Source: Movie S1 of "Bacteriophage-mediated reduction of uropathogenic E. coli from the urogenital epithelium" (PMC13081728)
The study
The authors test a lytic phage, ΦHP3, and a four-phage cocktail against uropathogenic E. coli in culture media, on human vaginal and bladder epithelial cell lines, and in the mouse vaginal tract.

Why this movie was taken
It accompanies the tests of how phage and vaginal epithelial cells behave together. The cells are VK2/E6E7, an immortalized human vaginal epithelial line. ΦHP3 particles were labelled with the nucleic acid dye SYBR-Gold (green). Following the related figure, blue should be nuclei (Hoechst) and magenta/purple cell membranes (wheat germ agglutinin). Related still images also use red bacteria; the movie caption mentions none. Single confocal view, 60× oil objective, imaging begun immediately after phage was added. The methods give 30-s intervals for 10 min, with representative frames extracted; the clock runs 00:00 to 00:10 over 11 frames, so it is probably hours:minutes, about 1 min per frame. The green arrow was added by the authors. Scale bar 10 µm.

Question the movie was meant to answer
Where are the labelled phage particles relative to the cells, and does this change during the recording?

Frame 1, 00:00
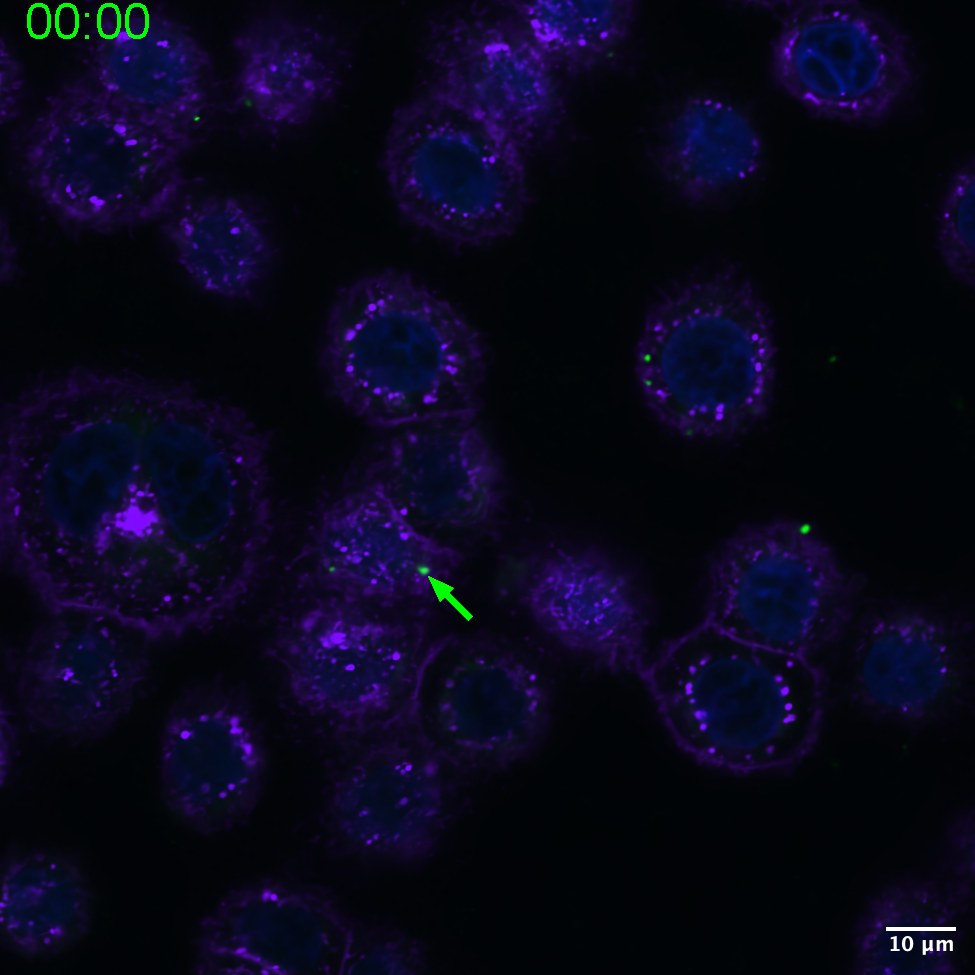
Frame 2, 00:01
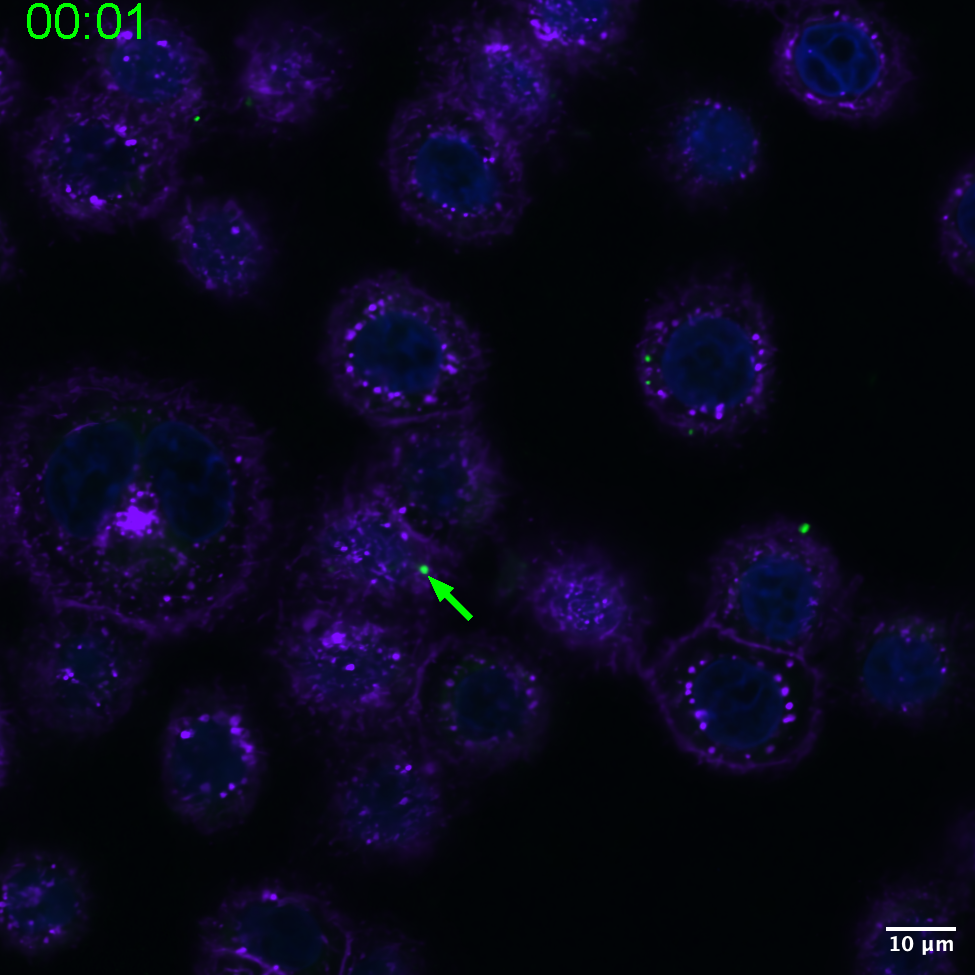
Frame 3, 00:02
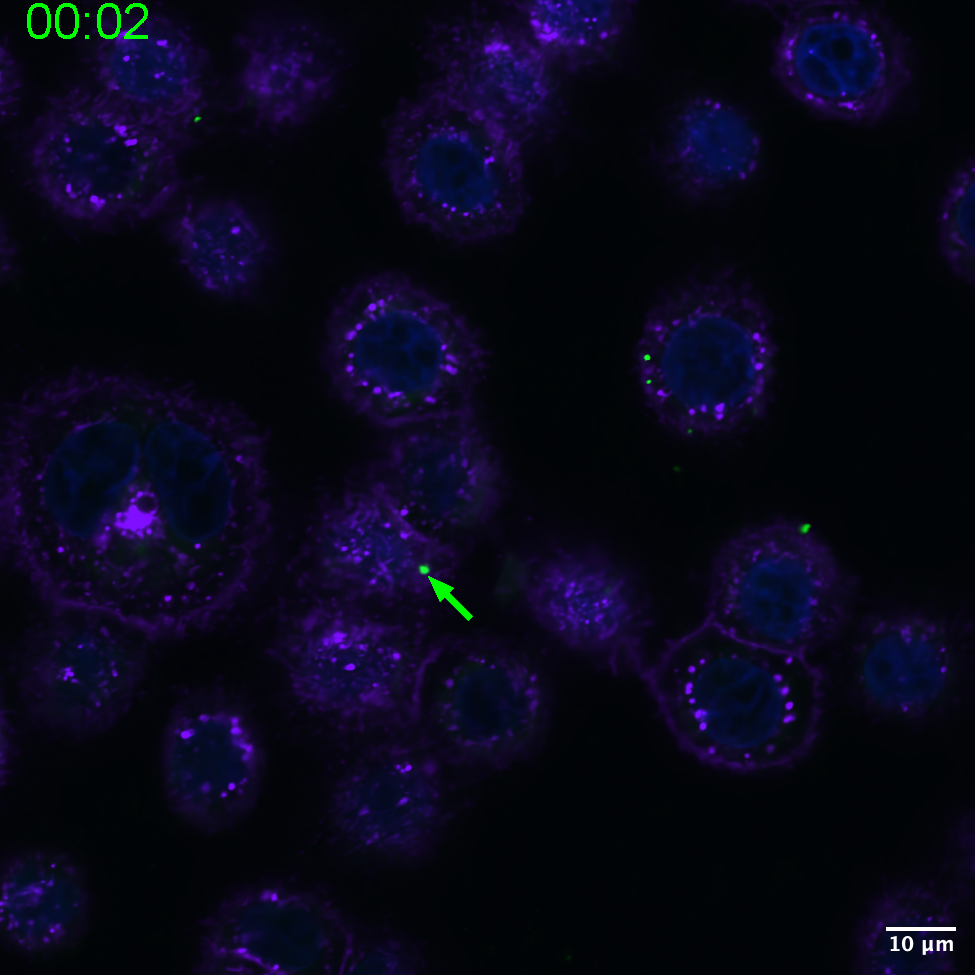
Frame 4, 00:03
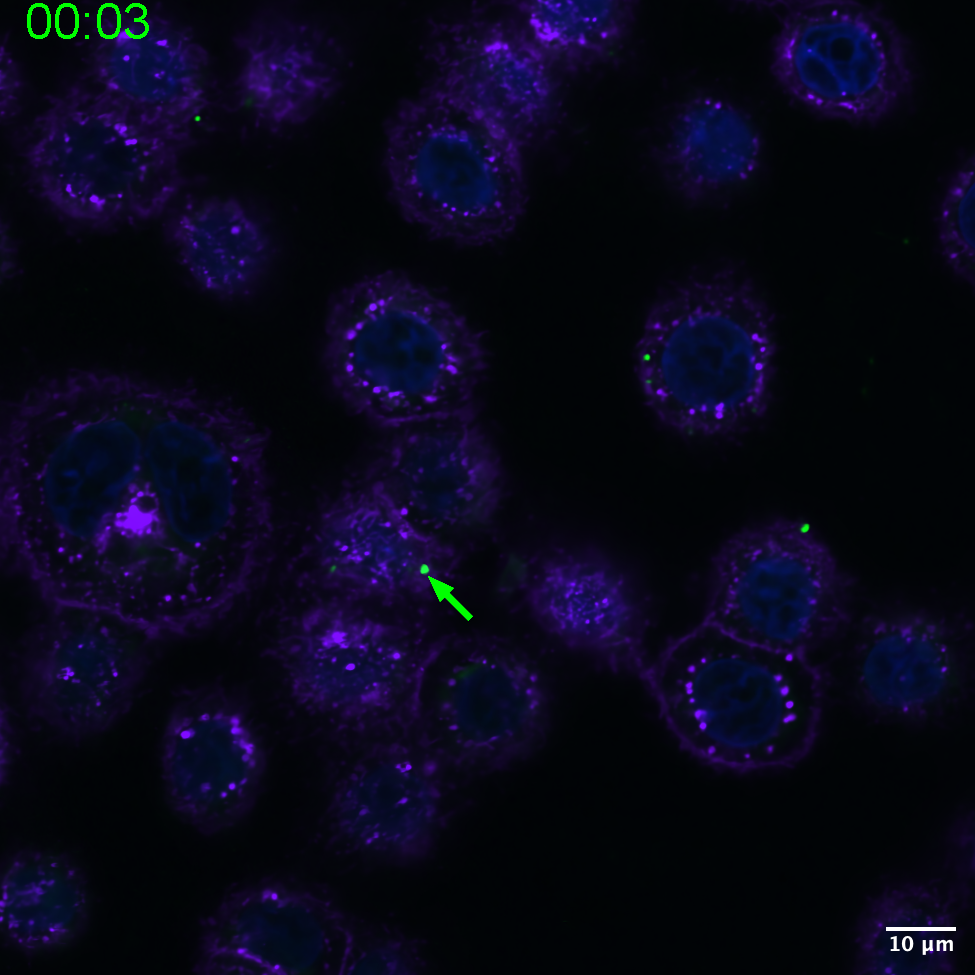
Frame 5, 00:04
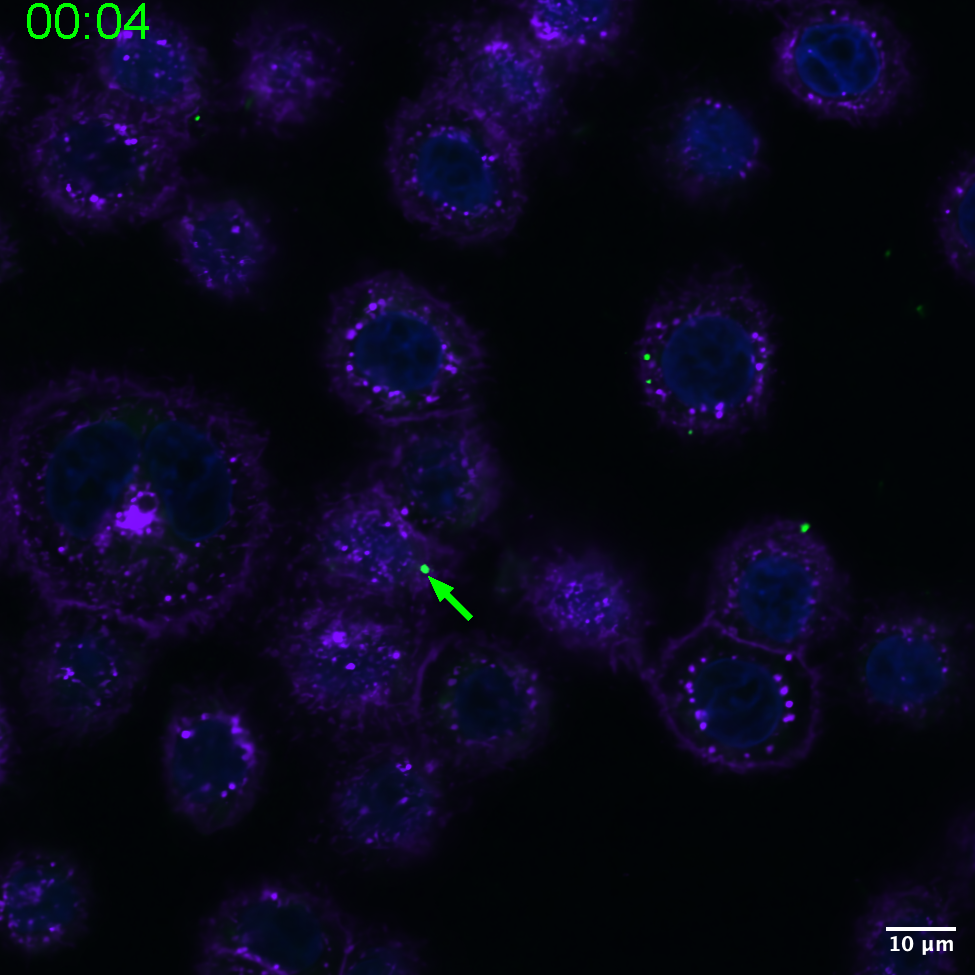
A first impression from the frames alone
The retained phage signal is already complete at time zero, then stops increasing. Seven spots are with cells in the first frame. All seven are still at their sites at 00:10, and at most one faint spot joins, although transient spots keep appearing in the medium. Continuing adhesion from a free pool should add spots over time. Possible explanations (inference): only a small aggregated fraction sticks on first contact, binding sites saturate, or some spots are dye-positive debris that was there before phage was added. The last would change what the movie shows about phage.

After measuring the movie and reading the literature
Green spots on cells predate the first frame
In one movie, all seven clear dye spots taken to be phage are already on vaginal cells in the first frame and stay to the end with no clear new one, but one optical plane and this phage's low sticking rate mean the flat count does not show that binding stopped.

The question is whether labelled phage keeps landing on vaginal epithelial cells once recording starts. The tests that would settle it cannot be run on these files: there is no frame before phage, no z-stack, no dye-only control and no capsid label.

What is seen is simple. In this one movie, seven of seven clear spots are on cells in the first and last frames, and no clear spot joins. They barely move and sit on five cells, more often near cells than random points would be. Three fainter spots are also present at frame 1, so the true starting count is about ten; one of these dims, and the reader's supposed joiner is already faintly there. The only new persistent object is a filament. Artificial spots added halfway were recovered 57 of 60 times at modest brightness but 37 of 60 when faint, and two faint intermittent spots first appear in frames 2 and 3, so weak arrivals are not excluded.

The inference that adhesion stopped is weaker. The authors report 0.2% of 10^8 phage adherent after an hour. With 80,000 cells seeded that is about two per cell, and I estimate about one arrival in ten minutes in a slice one tenth of cell height (assumed). None or one is what slow, steady adhesion predicts. In the only other movie, on bladder cells, a spot lands at frame 8 and is still seen at the end, against a general halt.

The odd part is the number already present at frame 1. A constant rate starting one minute earlier does not give seven then one or fewer (p=4e-7), nor does five minutes (p=0.003); fifteen or more would be needed. That counts against a brief delay alone. Either attachment was faster during mixing, or some spots are not newly bound phage. Timing is loose too: the second movie's clock passes the stated ten minutes.

What the spots are is untested. Several are about a micrometre across and saturated. SYBR dyes can form fluorescent colloid, and SYBR-Gold signal failed to coincide with phage-like particles by electron microscopy in earlier work. Retained spots are not significantly brighter than free ones as a group.

The paper uses the movie as evidence of interaction and plots one 1-h adherence value; supplementary figures show no phage imaging. The nearest opened paper, PMC13370021, follows the same dye for 18 h. What is left as new is a seven-spot count in one field. I judge it mainly a caution about what the first frame proves.

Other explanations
1. Dye-positive objects other than single phage (colloid, aggregate, nucleic-acid debris), in the inoculum or on cells beforehand: about 35%; partly overlaps with the best explanation. For: several spots are micrometre-sized and saturated; labelling used 2.5x SYBR-Gold; PMC6549941 shows SYBR Green I colloid and dye-only fluorescence of SYBR Gold with surfactant; explains the time-zero excess. Against: CsCl purification and three 100-kDa washes. The Fig. 2D no-phage still shows no green but is labelled Hoechst/WGA only, so it may not test this.
2. A small sticky fraction captured on first contact, then exhausted: about 8%. For: five retained spots outshine every transient. Against: group p=0.13; a free particle sticks late in Movie S2.
3. Binding sites saturate within a minute: about 3%. For: flat count. Against: the seven spots sit on only 5 cells, 0.2% of input binds in 1 h, late arrival in Movie S2.
4. Turnover at steady state: about 2%. Against: the same seven spots persist individually.
5. Arrivals missed above or below the plane or below detection: not exclusive; faint spots recovered 62%.

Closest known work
Nearest: PMC13370021 (opened). SYBR-Gold K1F and T4 on A549, HT29-MTX and Caco-2 over 18 h; wild-type K1F minimally internalized, adhesin-bearing phage more. Same dye and live design; differs in duration and intracellular readout. Left as new: only a single-field count of surface spots in the first minutes, for ΦHP3 on VK2.
PMC10602308 (opened): SYBR-Gold T4 added right before acquisition, one image per 2 min for 2 h; describes continual accumulation, the opposite trend over a longer window.
PMC5698557 (opened): SYBR-Gold T4 on MDCK; few positive cells at 2 h; dye did not colocalize with virus-like particles by correlative EM. No time-zero count.
PMC6549941 (opened): SYBR dye colloid can be miscounted as virions; no mammalian cells.
PMC13081728 (source, opened).
No paper found in these searches reports binding already complete at the first image.

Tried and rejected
Drift, repeated or spliced frames: do not explain the pattern. The new filament at (600,122) as captured phage: rejected on shape; similar green ruffles and filaments are seen elsewhere from frame 1. 'Bound spots are brighter than free ones': not significant. A few minutes' delay at a constant rate as the whole explanation: rejected, p=0.003 at 5 min. Growing patch in Movie S2 as adhering phage: not accepted; irregular, over the nucleus, present from frame 1. A count of spot-free cells: dropped because segmentation over-splits. Literature searches for first-minute binding kinetics gave no direct match.

